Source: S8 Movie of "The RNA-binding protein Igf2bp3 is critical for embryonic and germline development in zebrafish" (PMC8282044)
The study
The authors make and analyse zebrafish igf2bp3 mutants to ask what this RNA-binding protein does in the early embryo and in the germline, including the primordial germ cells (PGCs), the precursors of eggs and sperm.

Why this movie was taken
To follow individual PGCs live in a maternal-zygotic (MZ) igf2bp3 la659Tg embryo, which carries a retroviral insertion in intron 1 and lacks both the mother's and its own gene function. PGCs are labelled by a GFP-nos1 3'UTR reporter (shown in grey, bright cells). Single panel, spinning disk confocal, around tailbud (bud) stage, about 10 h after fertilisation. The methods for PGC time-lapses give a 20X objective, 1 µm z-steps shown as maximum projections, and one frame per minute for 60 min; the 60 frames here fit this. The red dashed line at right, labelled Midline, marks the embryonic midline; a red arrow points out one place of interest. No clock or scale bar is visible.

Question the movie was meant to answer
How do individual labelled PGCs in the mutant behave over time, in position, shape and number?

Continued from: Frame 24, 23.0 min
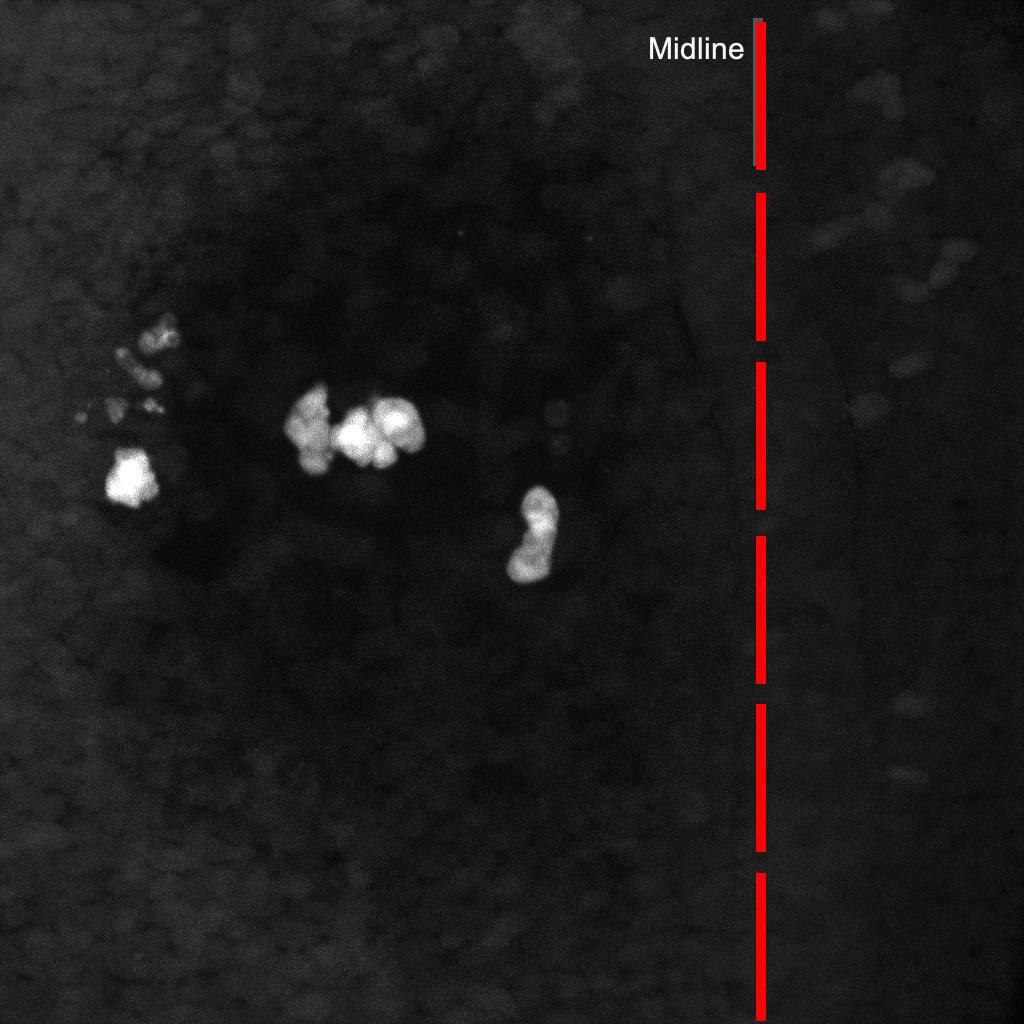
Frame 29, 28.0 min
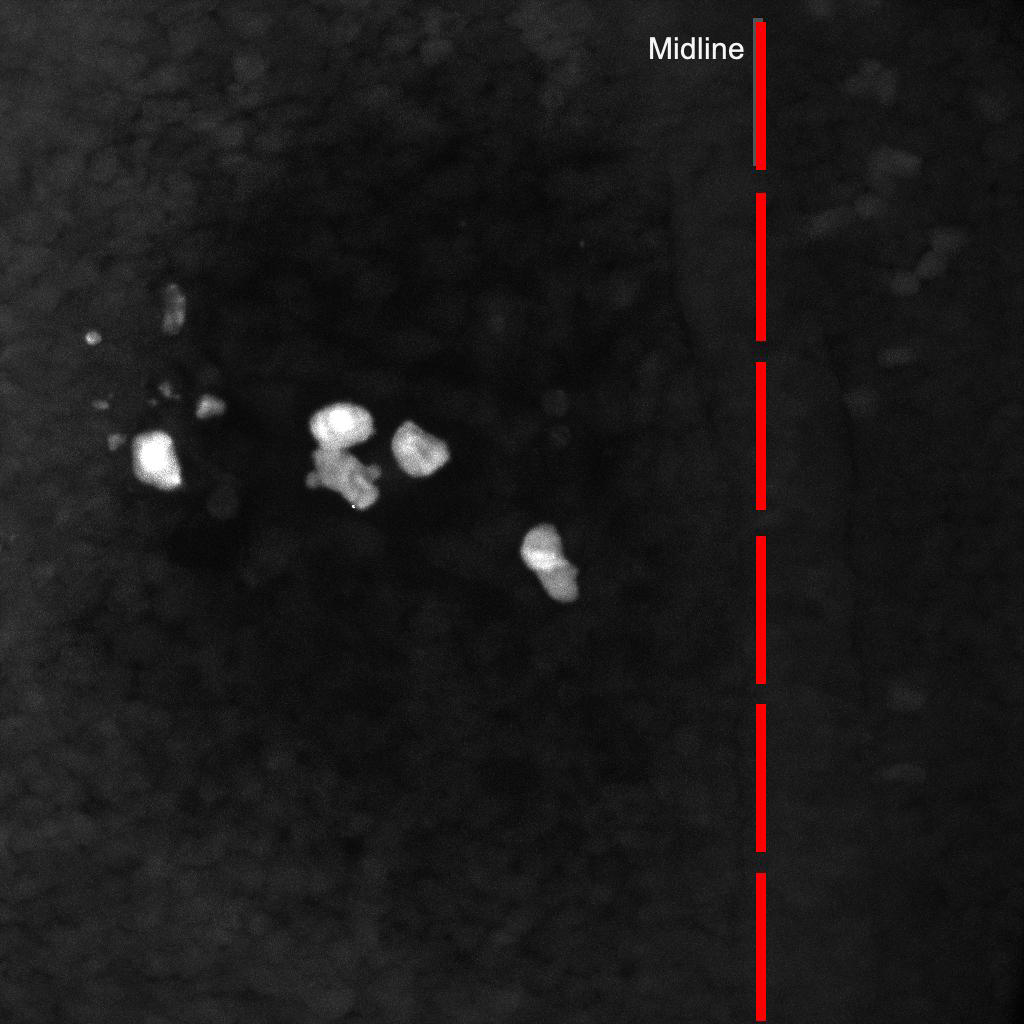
The second PGC partly recovers, then deforms again. By 25 min it is smoother and regains a bright centre, so the earlier dimming was partly reversible and probably reflected shape or depth. By 28 min it is dim and mottled again, with small buds on several sides as it extends away from the third PGC. That fits unpolarised blebbing, but damage remains possible.

The third PGC absorbs its lobes into a smooth oval. The fourth stretches toward the midline, pulls free by 27 min and rounds up. The fifth extends a hair-thin process from its front at 24 min; this swells into a lobe while the rear is drawn in, so a fine process can again precede a bleb.

The most lateral PGC smooths, easing concern about its roughness. The knobby remnant divides, and its pieces move apart faster than tissue drift explains. Neighbouring cells may be carrying or pushing them, as embryonic epithelial cells do elsewhere. All five PGCs persist.

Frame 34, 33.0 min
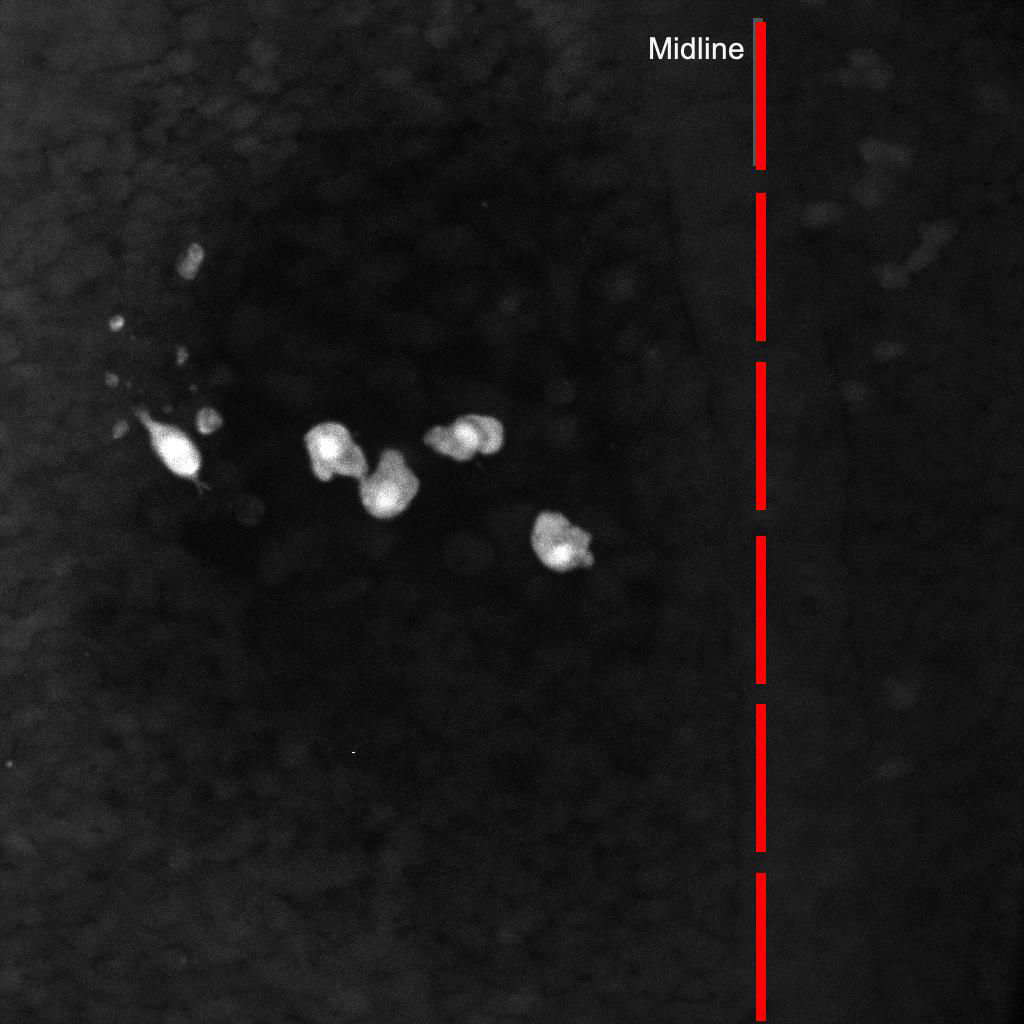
The second PGC recovers again: its buds draw in, a bright centre returns by 30 min and its outline smooths, so the mottled phases now look more like reversible, unpolarised blebbing than progressive decline. It shifts medially, little more than the tissue drift.

The third PGC pulls off it, pours through a narrow neck into a lateral lobe, rounds up at 32 min, then reaches back to touch it. The fourth runs medially, rounds up at 31 min and protrudes medially again, resembling run, tumble, run. The fifth loses its two-lobed column, buds on several sides and barely travels, so the squeezing I suggested did not lead to passage.

The most lateral PGC changes most: a hair-thin medial process appears at 29 min, and by 33 min it is a spindle drawn out at both ends. Without a bleb or clear travel beyond tissue drift, it is probably anchored or stretched by neighbours rather than migrating.

The remains compact and disperse further; one beside this PGC rounds up, possibly inside a neighbour. All five PGCs persist.

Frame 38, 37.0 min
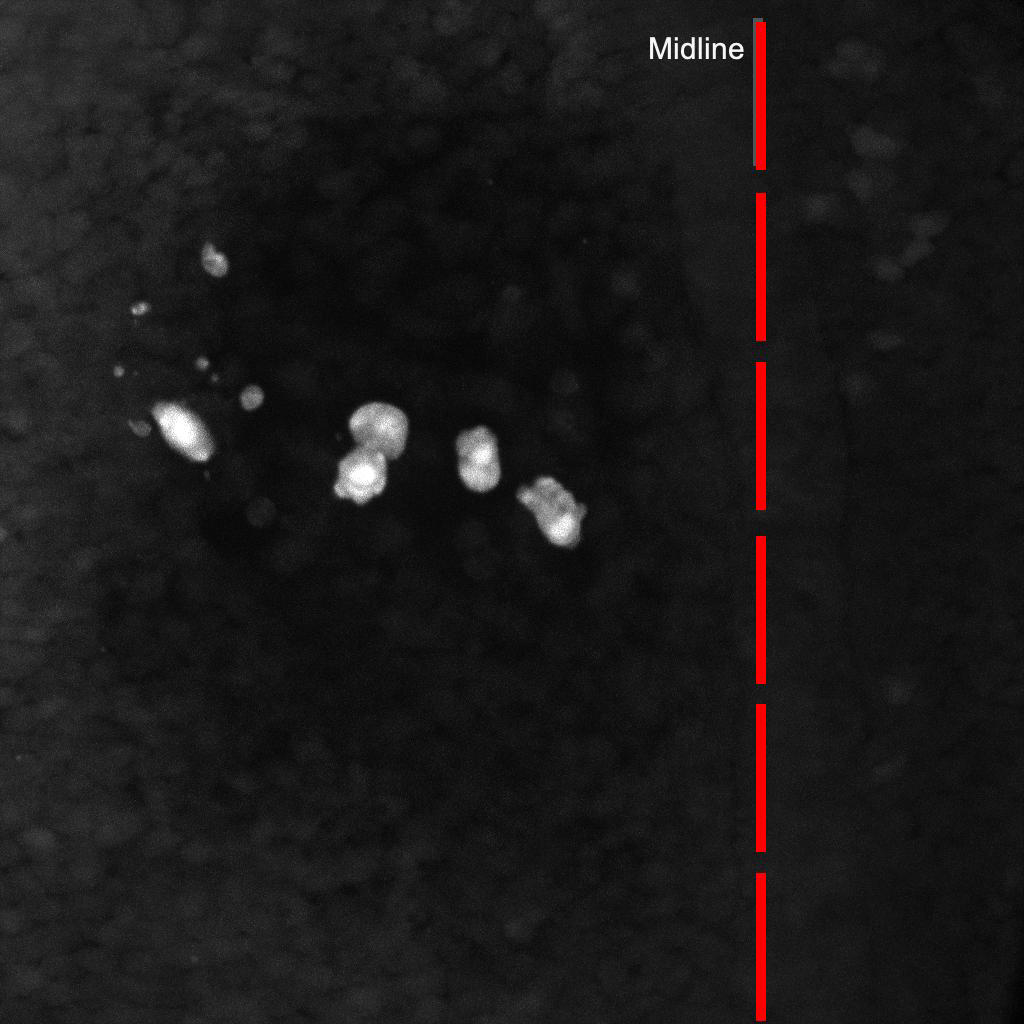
The mutant PGCs keep repolarising, but independently rather than as a directed group. The second PGC pours from its rounded body into the lobe it had raised, running parallel to the midline, and slides past the third, which shifts the opposite way. Their bodies are pressed side by side at 35 min, and by 37 min they have rolled partly around each other, still touching. The second is now smooth and evenly labelled, though dimmer than the third, adding to the evidence against steady decline; the third regains a bright centre and carries small buds.

The fourth's medial run stops: it sprouts lobes on several sides at 34–35 min, then becomes an oval aligned with the midline. The fifth extends a lobe toward it and shifts that way, nucleus probably rearward, before budding again.

The most lateral PGC fills its tapered lateral end and loses its thin medial process, leaving a speck. That weakens my anchored-or-stretched reading; it may have crept with a retraction fibre.

The remnant beside it moves medially faster than other fragments, probably carried by a neighbour. All five PGCs persist.

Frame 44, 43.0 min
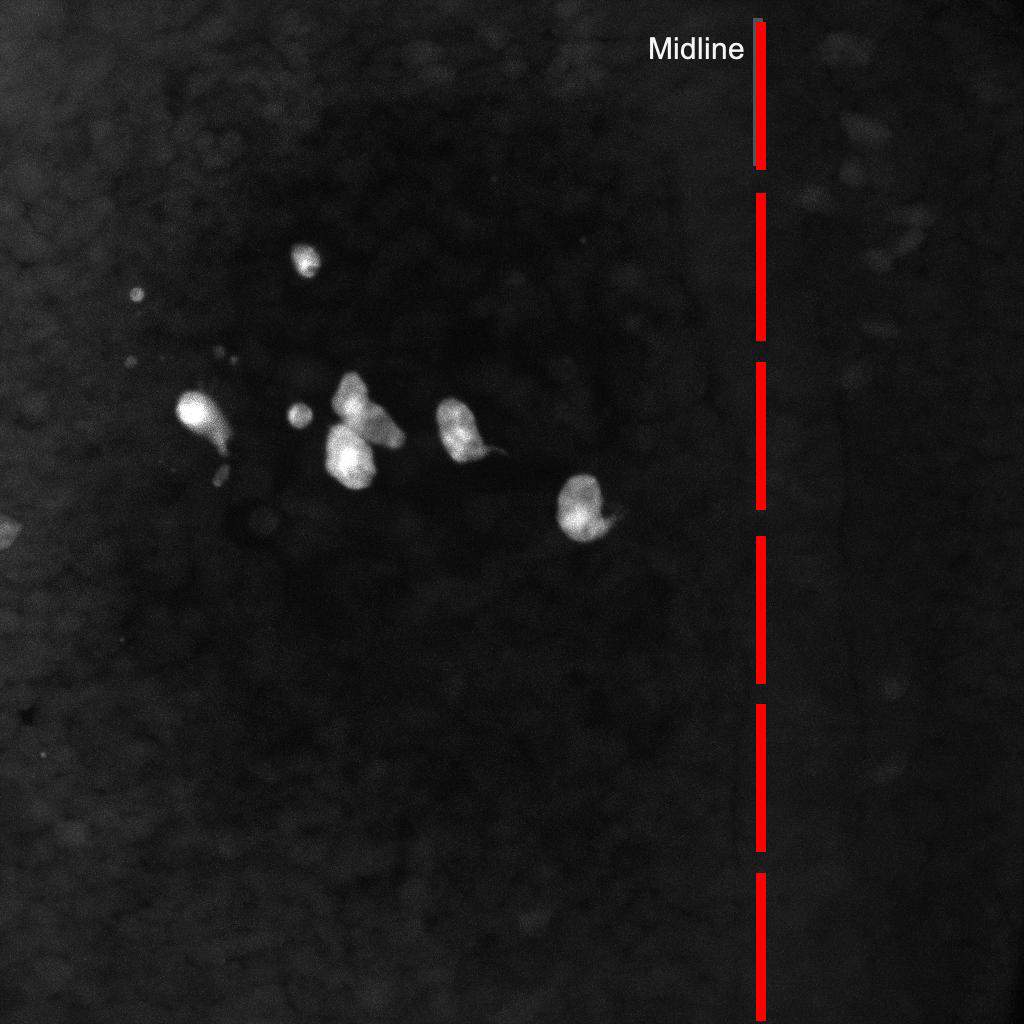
The mutant PGCs go through another cycle of blebbing and repolarising. The fourth PGC buds on one side at 38–39 min, then elongates and shifts laterally against the tissue drift. Its medial end narrows into a thin tail, probably a retraction fibre. The fifth rounds up and moves medially, so it is no longer following the fourth, and has raised a thin medial process by 43 min.

The third PGC draws in its buds and smooths into an oval. The second, still touching it, becomes many-lobed at 41 min, then a two-lobed body pinched in the middle by 43 min, dimmer than its neighbour. This is probably flow into a new lobe, but early fragmentation or division cannot yet be excluded.

The most lateral PGC becomes a teardrop with a medial tail, without outpacing the drift. Several remnants move medially faster than their neighbours. The largest stretches out while moving fast, then rounds and slows after 40 min, suggesting transport by neighbours, though a motile fragment is possible.

All five PGCs persist; a dim body of unknown identity enters at the lateral edge.

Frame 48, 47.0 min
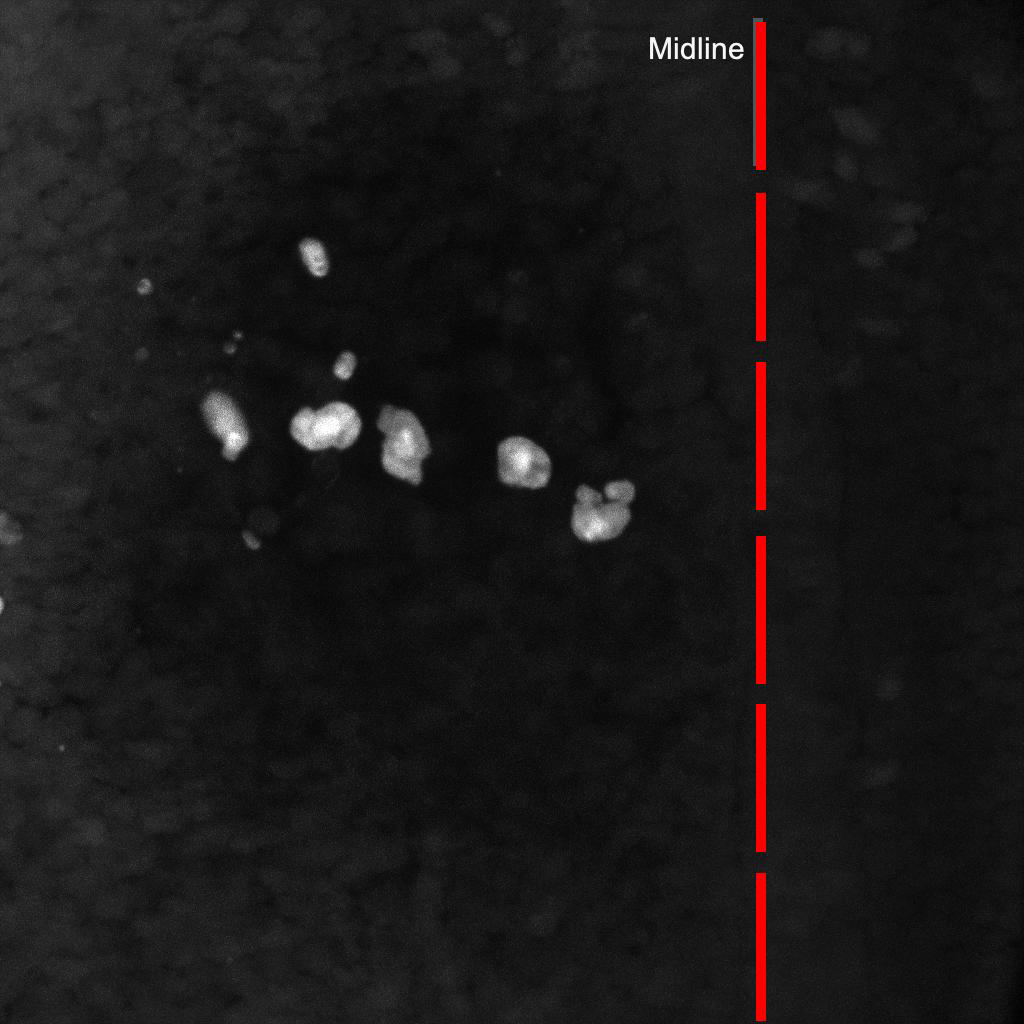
The mutant PGCs continue to run and tumble, and another thin process becomes a leading front. The fourth PGC's medial thread swells into a narrow lobe at 44 min. The body pours into it, advances about a cell length toward the midline, and rounds up by 47 min, so my retraction-fibre reading was wrong. The fifth's medial process also swells, but necked buds then form on several sides while its bright centre gains little ground, resembling a tumble.

The second PGC merges its lobes into one elongated body, arguing against fragmentation or division, then separates from the third. The third pushes out lateral lobes and shifts that way against the drift, so the two have exchanged places: the third now lies lateral to the second. In the most lateral PGC, the brightest region moves to the tapered medial end, probably by cytoplasmic flow.

A remnant meets the third PGC's edge, then separates by 46 min, while another moves the opposite way along the body axis; separate neighbours may be carrying them. All five PGCs persist, and a second unidentified bright body reaches the lateral edge.

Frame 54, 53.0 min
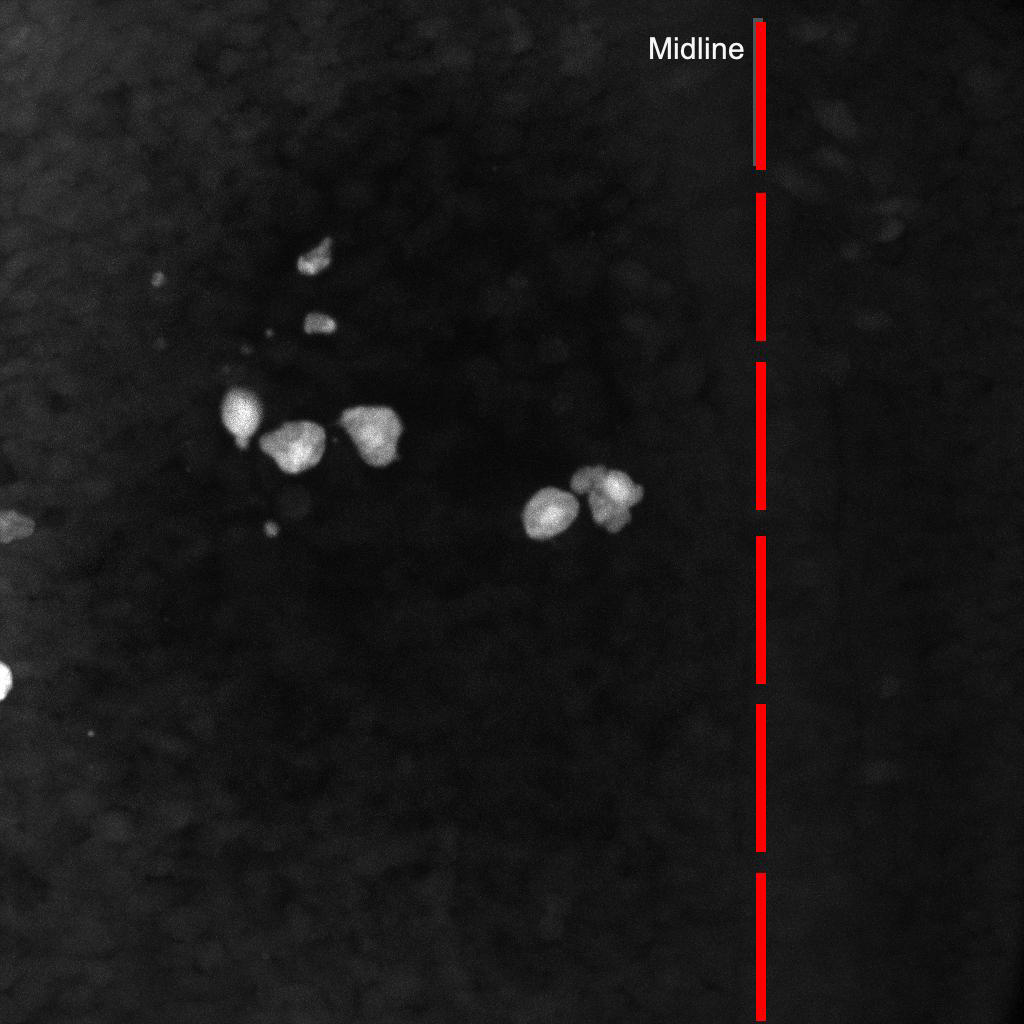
The mutant PGCs still complete run-and-tumble cycles, so motility persists without progressive breakdown. The fourth PGC inflates a medial lobe at 48–49 min, pours into it and meets the fifth by 50–51 min, then withdraws its front and becomes a smooth oval. The fifth merges its buds into one lobe. Its bright centre, probably the nucleus, enters by 51 min, but the old body stays lumpy and new buds form, so emptying of the rear seems incomplete.

The third PGC crawls laterally, rounds up, then points a blunt lobe at the most lateral PGC. The second rounds up by 49 min, pinches into two lobes at 52 min, then broadens and shifts laterally. A speck left between these two could be a shed retraction fibre. The most lateral PGC keeps its tail and drifts.

The largest remnant grows a point without travelling, while another moves away from the third PGC, then slows. Squeezing or transport by neighbours fits, though residual motility is possible. All five PGCs persist; the bright edge body may be another PGC.

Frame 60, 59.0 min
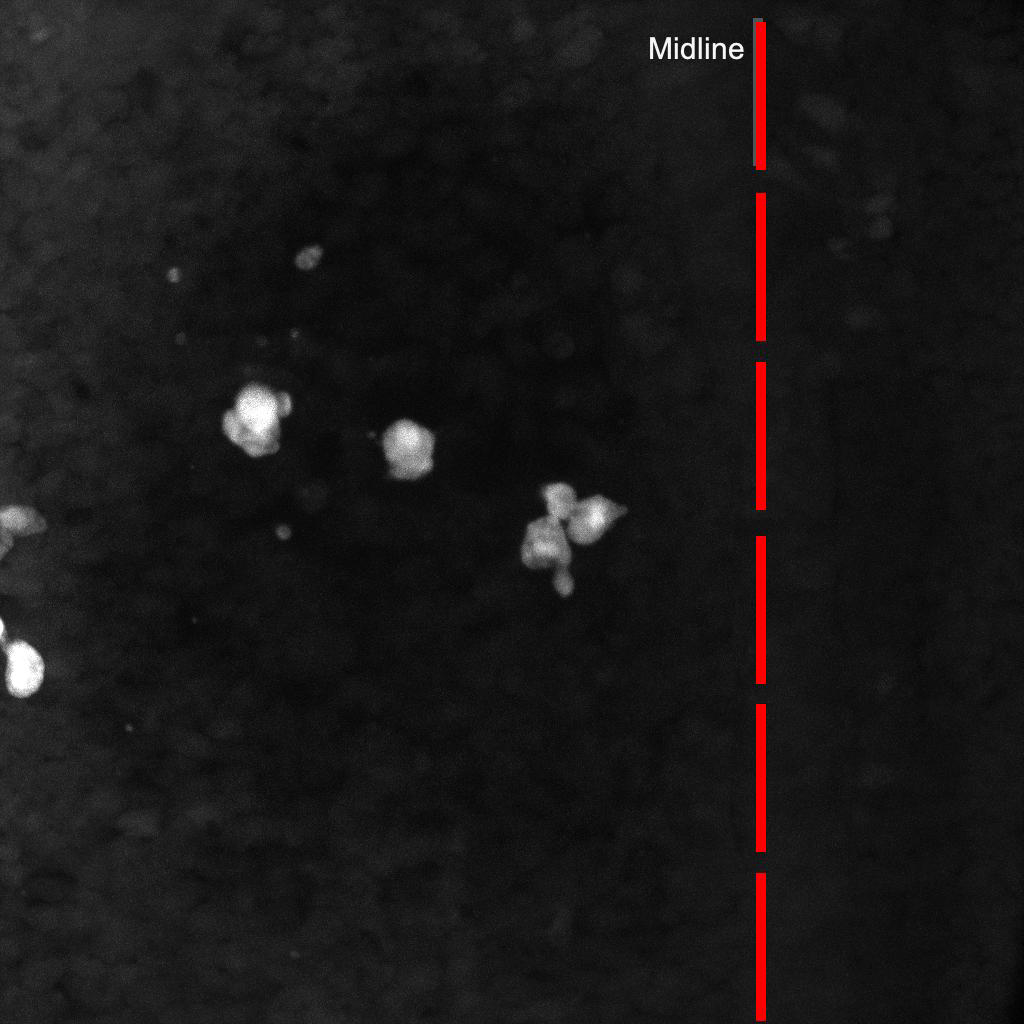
The mutant PGCs stay motile to the end, without a shared direction. The third PGC crawls laterally against the drift, meets the most lateral PGC by 55–56 min, then slides until their bodies largely overlap by 59 min. The brighter core is probably stacking in depth rather than fusion or higher reporter expression. The second PGC extends a fine medial point at 55 min, fills it as a lobe by 56 min and advances medially, while the fourth makes a necked knob and several lobes with little travel, resembling a tumble. The fifth merges its buds into a curved body, supporting completed flow, then repolarises with a pointed medial end. Between the fourth and fifth a necked, rounded lobe swells at 57–59 min, probably from the fifth's rear; it could be a bleb or a piece being shed, and the movie ends before this is settled.

One remnant reverses and reaches the lateral pair, probably carried by a neighbour; the largest shrinks and dims. The bright edge body now looks PGC-sized, supporting its identity.

All five tracked PGCs survive the hour; the initial fragments probably record an earlier loss, but this movie alone cannot link that to Igf2bp3.

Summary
PGCs crawl when cortical tension drives cytoplasm into blebs and the rear is then drawn in; in other work, Cxcl12a biases the direction. The mutant PGCs retain this machinery. By 3 min the third from the lateral side had poured through a narrow neck into a new lobe, and the fourth did so at 21–23 and 44–47 min. Between runs, cells rounded up or budded on several sides, as the fifth did at 12–13 min, resembling tumbles. Early lateral moves (4–7 min) gave way to independent turns. The second and third slid past each other at 34–37 min and exchanged places: over the hour the third ended about three cell diameters lateral of its start, against the tissue drift, and the second about two diameters medial. Meanwhile the lateral tissue converged toward the midline, carrying the most lateral PGC, which blebbed little. The second PGC became dim and mottled at 20–23 and 28 min but recovered, so this was not steady decline. The small spheres present at 0 min split, dimmed and scattered, some travelling faster than the tissue. They are probably remains of an earlier PGC death. By 59 min the third PGC overlapped the most lateral one, and PGC-sized bodies had entered at the lateral edge.

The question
The movie answers this partly. Position and shape are clear: four of the five intact PGCs actively move and repeatedly change shape (3, 23, 43–47 and 55–56 min), without a lasting shared direction, while the most lateral mainly drifts. All five persist to 59 min, although the last overlap makes the count there depend on tracking. The paper's wild-type movie at this stage shows many clustered PGCs, most tracked ones advancing toward the midline; one embryo of each cannot measure the difference. The arrowed fragments (0–18 min) and their dispersal (23–43 min) fit loss of at least one PGC by fragmentation before the movie began; another movie of the same mutant shows similar small spheres beside a dim PGC. Without a death marker or the whole embryo in view, this movie cannot show that loss of Igf2bp3 caused it, or that motility is normal.

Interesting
First, hair-thin processes often precede a lobe at the same site (0–1, 24–26, 43–44 and 55–56 min), though some only retract. In wild-type PGCs, filopodia concentrate at the front and help polarise the cell, but blebs also form without them (PMC4397908). The threads may therefore mark a chosen front rather than trigger the bleb. Image membrane and F-actin reporters every few seconds, and perturb filopodia.

Second, remnants outpace the tissue and move separately (28–43 min; one reverses by 59 min). Neighbours may engulf or push them, as embryonic epithelial cells do elsewhere, or fragments may keep some motility. I favour transport, with moderate confidence. Label somatic membranes and phosphatidylserine, and block uptake.

Third, the most lateral PGC, often the brightest and starting beside the debris, blebs least, and may have pinched off a small piece at 21–22 min. It may be in early decline, or held by its surroundings: PGCs bleb less in ectoderm than in mesoderm (PMC10110502). Confidence is low from one cell. Track many mutant and wild-type PGCs for longer, with tissue, myosin and caspase reporters, to ask whether poor blebbing predicts fragmentation.

